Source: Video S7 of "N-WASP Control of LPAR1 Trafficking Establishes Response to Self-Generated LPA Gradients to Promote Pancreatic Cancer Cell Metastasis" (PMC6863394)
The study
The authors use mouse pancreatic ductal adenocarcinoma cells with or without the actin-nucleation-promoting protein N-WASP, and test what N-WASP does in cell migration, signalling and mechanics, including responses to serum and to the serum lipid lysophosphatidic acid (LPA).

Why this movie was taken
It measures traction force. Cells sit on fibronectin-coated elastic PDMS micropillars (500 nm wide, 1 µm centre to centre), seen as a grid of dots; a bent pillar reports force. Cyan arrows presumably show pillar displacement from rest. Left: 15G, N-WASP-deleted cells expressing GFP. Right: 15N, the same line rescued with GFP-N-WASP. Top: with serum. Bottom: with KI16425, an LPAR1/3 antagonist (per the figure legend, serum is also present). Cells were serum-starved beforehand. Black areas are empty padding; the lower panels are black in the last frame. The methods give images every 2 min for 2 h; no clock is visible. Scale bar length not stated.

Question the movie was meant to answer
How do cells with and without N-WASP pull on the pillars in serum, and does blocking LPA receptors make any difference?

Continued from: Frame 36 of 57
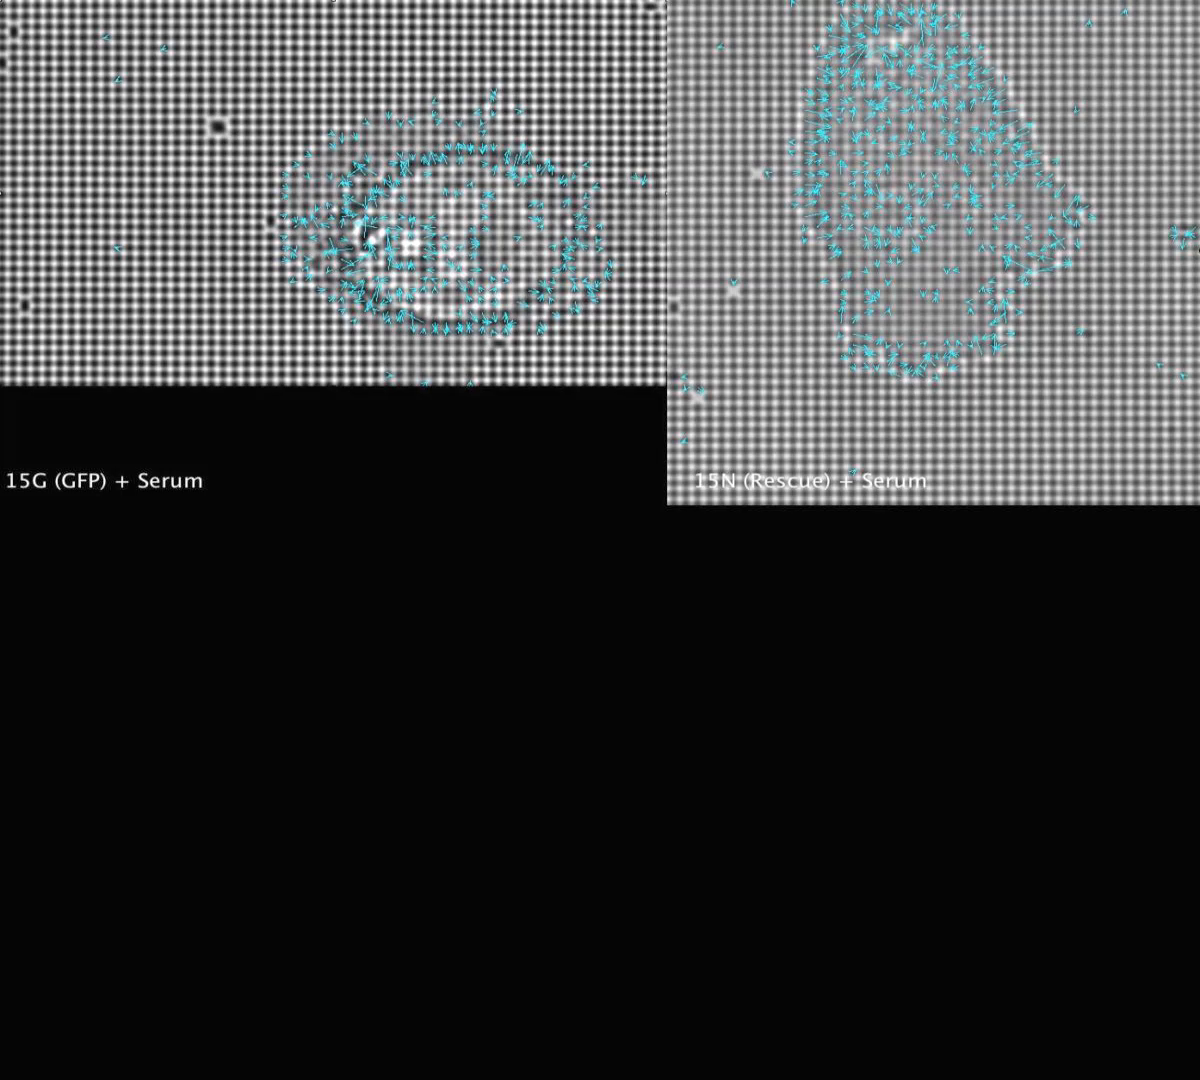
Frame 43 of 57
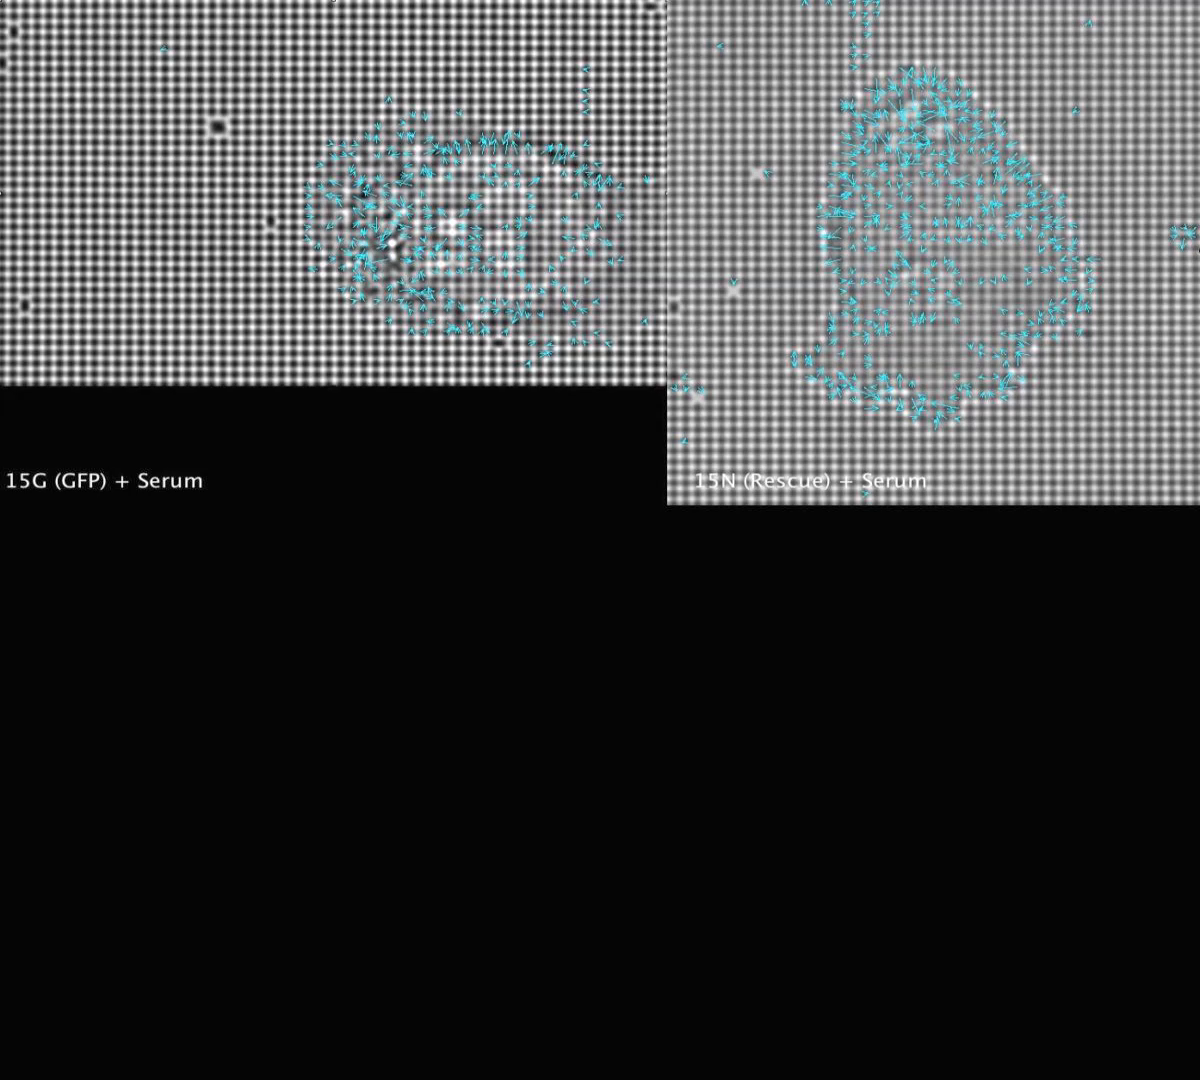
The rescued cell in serum turns its protrusion–retraction cycle into net movement. Its rear, until now cut off by the panel edge, comes into view and draws forward by several pillar rows while the foot's front barely moves. The front then advances, sends out a pointed side corner and fills the notch on the opposite flank, making a broad fan. Long deflections gather at the narrowed rear and short ones line the fan, whose centre stays sparse. This suggests that myosin hauls in the rear against adhesions gripping both ends, after which actin assembly extends the front. The previous note's idea of weaker pulling now looks more like traction shifting rearward. The straight arrows behind the rear follow the same pillar column as the earlier line ahead of the foot, so they are probably a tracking error.

The N-WASP-deleted cell in serum also keeps moving. Its trailing edge advances about 2 µm, and around 78–84 min a broad, thin sheet spreads ahead of its body and runs out of view, with few deflections inside. A sheet on another side comes and goes. Its rim loading becomes uneven, surviving mainly along one flank, so this contractile pattern is changeable. Both cells thus advance behind thin sheets, and one cell per genotype cannot reveal a difference in movement due to N-WASP.

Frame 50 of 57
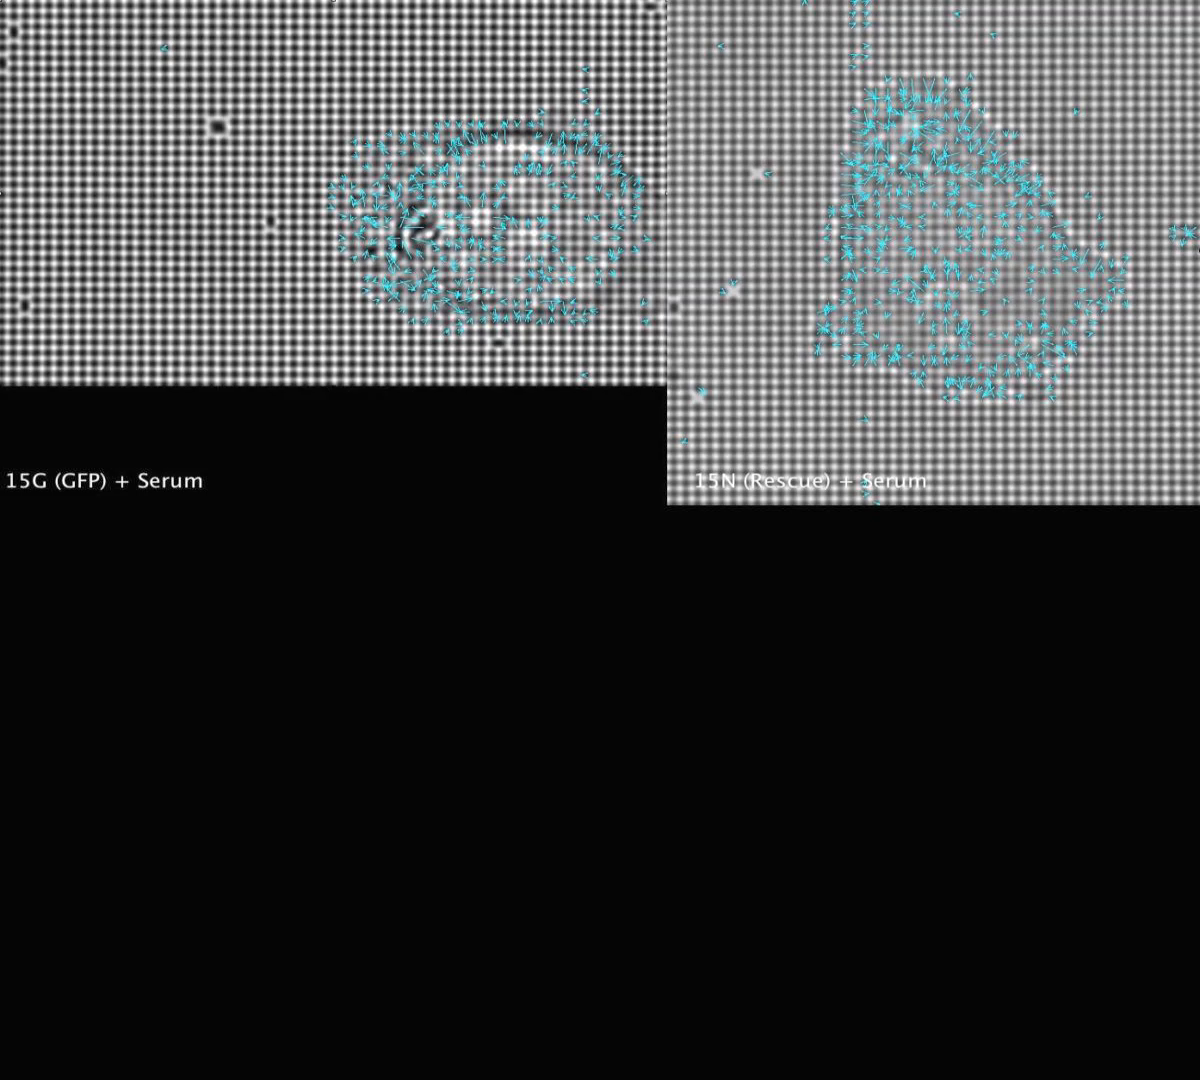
The rescued cell in serum changes direction instead of continuing forward. Its front briefly advances to a point, while one side corner pulls in. The front then retreats a few pillar rows as the opposite flank pushes out a pointed lobe. Probably actin assembly shifts to that flank while adhesions at the old front release or are dragged back. The fan's formerly sparse centre gains deflections, and long ones remain near the nearly stationary rear, so the cell turns without an obvious loss of grip. Its forward movement was therefore not sustained, although the cell centre shifts about 2 µm sideways.

The N-WASP-deleted cell restores deflections around most of its oval rim; the load varies between flanks but tightens again by the end. Small sheets come and go, while the broad sheet ahead still reaches the edge of the view and the dense body and trailing edge follow by about 2 µm. Renewed peripheral actomyosin tension could explain the rim pattern, and both this pattern and steady displacement occur without N-WASP.

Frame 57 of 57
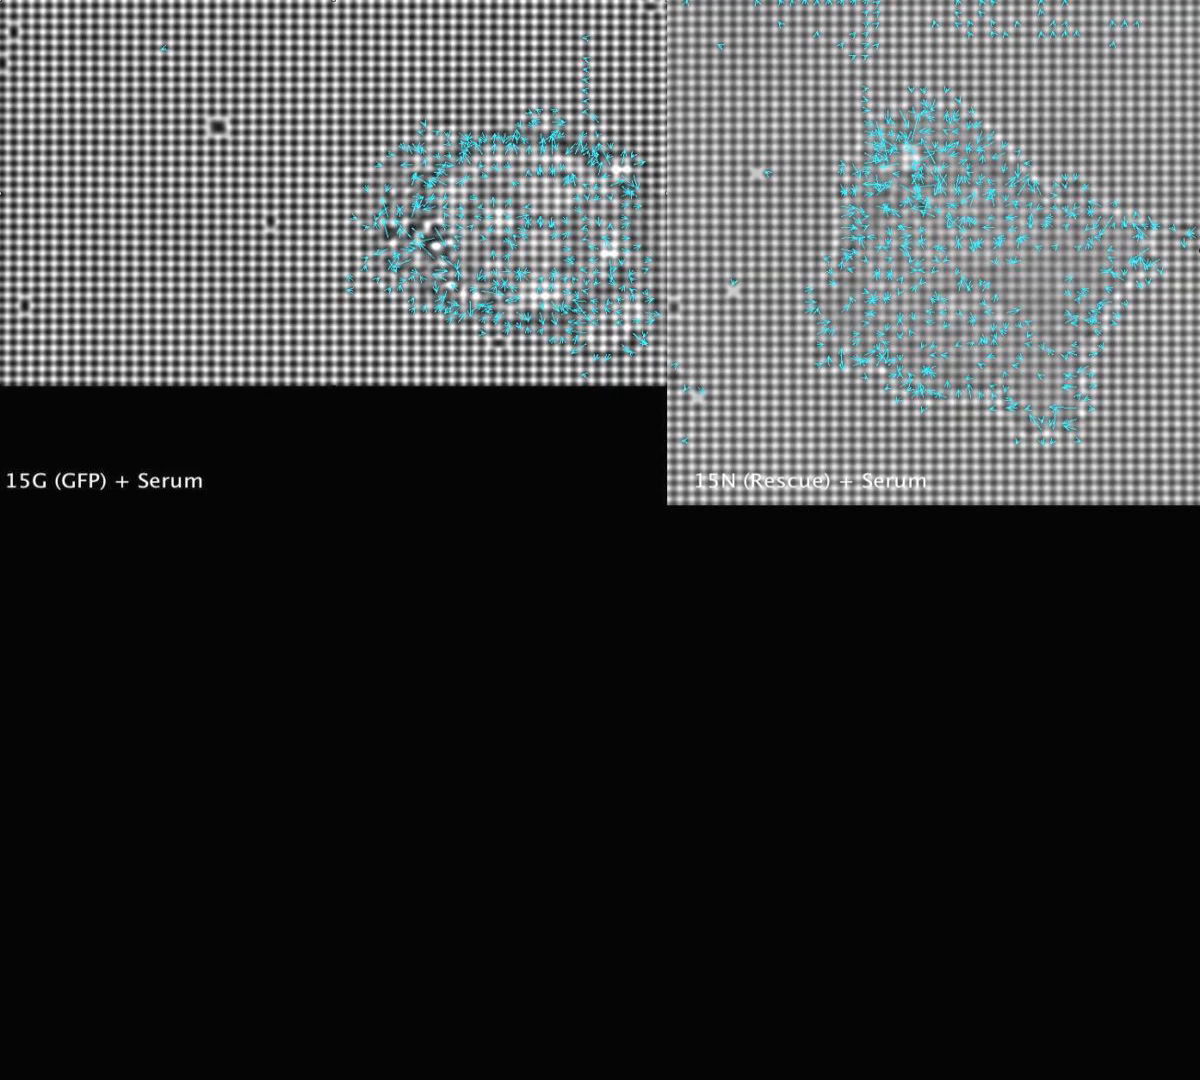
The rescued cell in serum stretches into an angular, several-cornered shape by protruding in more than one direction. One corner of its old front briefly pushes out, then pulls back, while the flank lobe and the opposite front corner extend by several pillar rows and the edge between them curves inward. Adhesions probably anchor these two tips while actomyosin tension draws in the margin between them. The longest deflections remain at the nearly stationary rear, whereas those at the tips are mostly short. Competing protrusions enlarge its footprint by about 15% and shift its centre by only about 2 µm, so the cell stretches more than it travels.

The N-WASP-deleted cell withdraws a thin margin and, in the last few minutes, puts out a lobe diagonally opposite that soon looks thick and rounded, perhaps a ruffle or bleb. Its trailing edge advances another 2–3 µm and its rim stays loaded. Sustained traction therefore does not require N-WASP; whether N-WASP changes its strength or dynamics needs force measurements across many cells.

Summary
The cells pull on fibronectin-coated pillars through adhesions loaded by actomyosin, while actin assembly probably extends their edges. At two-minute intervals, the rescued cell in serum forms a foot by 14 min, rounds up by 28 min with dense, long deflections that peak at about 32 min, respreads by 42 min and rebuilds the foot by 54 min. By 84 min its rear has followed, leaving long deflections at the rear and shorter ones around the fan-shaped front. It then turns and ends at 112 min as an angular cell with competing corners.

The N-WASP-deleted cell in serum withdraws from its broad initial spread, extends and withdraws thin sheets, and advances steadily: its trailing edge moves about 15 µm in 112 min. From about 78 min a broad sheet ahead of it runs out of view. Its deflections increasingly line the rim of the dense body.

Under KI16425, the deleted cell spreads by about a third with fluctuating rim loading, while the rescued cell changes from elongated to square and moves its centre about 6 µm with mostly short deflections. Both records end after 54 min.

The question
Partly. Both genotypes pull in serum throughout, so N-WASP is not essential for traction. The share of the cell's footprint covered by long deflections (over about 1.25 pillar spacings, which allows for the larger magnification of the KI16425 panels) rises in the rescued cell from about 10% early on to 34% when rounded (frame 17), then stays near 15–20%. In the deleted cell it stays between about 12 and 20%.

Under KI16425 the deleted cell remains at about 16–21%, whereas the rescued cell has only about 4–11%. This direction fits a drug effect that depends on N-WASP, and the authors conclude that N-WASP couples LPAR1 signalling to RhoA activation and contraction. In their RhoA-biosensor movie the readout shifts the same way in both genotypes when serum arrives, so a RhoA response without N-WASP could help explain why the deleted cell still pulls. One cell per condition, no before-and-after treatment, unscaled arrows, cell-shape differences and short drug records prevent a firm conclusion. Straight arrow lines recur in fixed pillar rows or columns and are best read as tracking errors.

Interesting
The rescued cell withdraws its foot and rebuilds it at the same site about 40 min after it first appears (frames 8, 15, 28). Residual adhesions or membrane could mark that site. The return is clear, but a memory is a guess from one cycle. Imaging paxillin and actin through many cycles, with myosin inhibition, would test it.

The deleted cell advances behind a thin leading sheet, and a disturbed, refractile patch stays near its trailing end (frames 15, 34, 42, 57). This could be folded membrane, blebbing or strongly bent pillars at a contractile rear. The patch is clear, its identity uncertain. Because the sheet needs no N-WASP, WAVE is a likely driver. Membrane and myosin imaging, with ROCK or WAVE-complex inhibition, would help.

The deleted cells show rim loading in both treatments, whereas the rescued cell in serum often pulls at corners joined by inward-curving edges (frames 28 and 57). N-WASP might influence whether tension runs around the rim or between discrete adhesions. Confidence is low: rim loading comes and goes, its arrows point both inward and outward, and the deleted cell's own sheet has a sparse centre and loaded sides like the rescued cell's foot (frames 28 and 31). Mapping forces with actin and adhesions across many cells, including an Arp2/3-binding mutant of N-WASP, would test this.

